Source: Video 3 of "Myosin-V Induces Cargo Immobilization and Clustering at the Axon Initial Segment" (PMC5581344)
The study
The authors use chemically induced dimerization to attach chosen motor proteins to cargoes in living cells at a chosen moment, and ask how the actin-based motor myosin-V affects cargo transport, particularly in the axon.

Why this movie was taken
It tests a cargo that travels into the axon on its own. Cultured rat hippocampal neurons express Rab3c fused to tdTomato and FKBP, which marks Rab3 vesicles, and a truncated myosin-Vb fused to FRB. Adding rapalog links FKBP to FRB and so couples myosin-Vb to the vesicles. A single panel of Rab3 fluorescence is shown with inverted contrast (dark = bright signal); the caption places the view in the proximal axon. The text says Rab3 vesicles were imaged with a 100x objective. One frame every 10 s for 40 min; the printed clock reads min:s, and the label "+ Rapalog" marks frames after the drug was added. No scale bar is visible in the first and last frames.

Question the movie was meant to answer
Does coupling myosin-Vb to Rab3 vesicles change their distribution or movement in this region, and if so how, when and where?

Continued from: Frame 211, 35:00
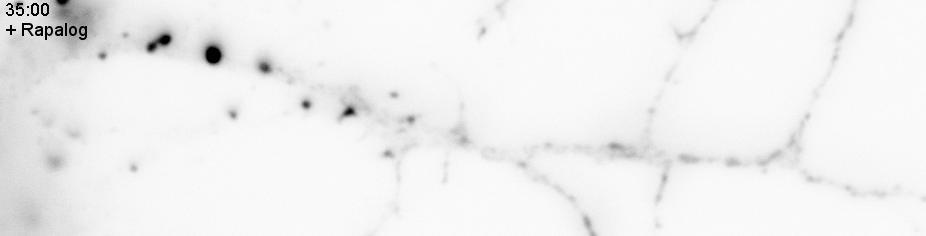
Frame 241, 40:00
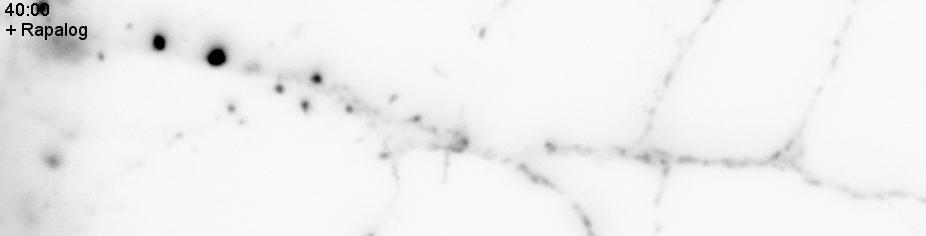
Thirty-seven minutes into rapalog, Rab3 vesicles end the movie in two states: durable clusters toward the presumed soma and continuing traffic farther out. The satellite fuses with its neighbour by 35:50 and stays fused, shifting that cluster slightly somaward, and the largest cluster remains close to its place. The third cluster instead loosens from 36:40 into a string, and by 38:20 a streak touches the largest cluster, possibly feeding it. By 40:00 only haze remains at its former site, while a compact spot strengthens on its distal side, so regrouping is not always somaward.

The cluster I called dense at 35:00 breaks up by 36:40, but the side spot nearby persists and another, present by 37:30, holds beside it. Myosin-V tethering at local actin, opposed by microtubule motors, probably explains this mix, though vesicle clumping remains possible.

The ascending process fills at 37:30–38:20, then mostly empties, and a group condenses briefly at the distal junction. Beyond the branch point puncta still move, but the main shaft carries about half its pre-drug Rab3. Coupling therefore appears to favour clustering in the soma-side axon, perhaps at the expense of the axon beyond, without arresting transport; this neuron alone lacks a rapalog-only control.

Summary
Rab3 vesicles normally travel along axonal microtubules, driven outward by kinesin-3 (KIF1A/KIF1Bβ, bound through MADD; PMC10959120) and inward by dynein in other work. Rapalog should add an actin motor, myosin-Vb, that could hold them at actin-rich sites.

Before the drug (label from 03:20), puncta reshuffled along the shaft and branches, with a dense pool at one branch point. From about 05:00, reshuffling increased everywhere, most toward the presumed soma: round spots appeared beside the shaft there, and dense groups gathered and dispersed around the descending branch and the branch-point pool. One protrusion tip filled and emptied repeatedly (05:00–06:00, 09:20–09:40, 10:20–11:10). Compact spots formed a row by 18:00–19:50; neighbours fused, split and exchanged vesicles until two large round clusters dominated from about 22:50 to 40:00. The larger grew from a shaft-edge site that already held Rab3 before the drug and a compact spot by about 07:40; the smaller came from spots that appeared around 17:10. Smaller clusters continued to dissolve and re-form, often but not always shifting somaward.

Farther out, puncta kept moving, but Rab3 in the main shaft fell to about half its baseline, while the soma-side axon kept its total. In fine processes Rab3 repeatedly entered and left. Myosin-V tethering opposed by microtubule motors probably explains this mix, although neither actin nor motors were visible.

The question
The movie answers partly. After rapalog, Rab3 changes from many small puncta along the soma-side axon (00:00) to round side spots (from about 05:00), a row of clusters (19:50) and two large clusters that wander by no more than about their own width, with a paler shaft around them (22:50–40:00). Movement first rises, then falls: on the soma side the pattern's correlation over 10 s drops from about 0.92 before the drug to 0.77 at 05:00–06:40, and is above baseline from about 23:20 as vesicles lock into clusters. Outside those clusters it never settles below baseline mobility. The branch-point region and distal branches keep exchanging vesicles, so transport is not generally arrested. The change is strongest nearest the presumed soma; it starts within two minutes of the drug and matures over about twenty.

One neuron with about three minutes of baseline and no rapalog-only control cannot prove myosin-V caused this; the early surge could also be a response to drug addition. Ten-second sampling prevents measuring individual vesicle runs, and the clusters saturate the display, so their Rab3 content is underestimated.

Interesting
1. Clusters coarsen: the large ones persist or grow as nearby spots thin or fuse with them (16:20–22:50, 33:10–35:50). Vesicles may be concentrating on actin patches, or sticking together through coupled motors. The coarsening is clear; its cause is uncertain. Label actin, add latrunculin, test motor-dead myosin, and use electron microscopy to see whether vesicles remain separate.

2. Durable clustering is confined to the soma side, while Rab3 beyond the branch point halves. The initial segment has more numerous and more extraction-resistant actin patches than the distal axon (PMC7186529), so proximal capture could both hold arriving vesicles and starve the axon beyond. I am confident of the regional difference, less so of the anatomy or of reduced outward delivery against inward return. Map ankyrin-G and actin, compare coupling levels along the axon, and photoactivate Rab3 near the soma to measure what passes.

3. Dense groups form repeatedly in two descending branches and move toward their junctions: the nearer branch (05:00–06:10, 15:30–16:00) and the farther one (20:50–21:50). This could be dynein-driven convoys or travelling swellings. I am moderately sure of the movement and unsure of its link to rapalog. Image a cytosolic fill and microtubules, with dynein inhibition and longer baselines.

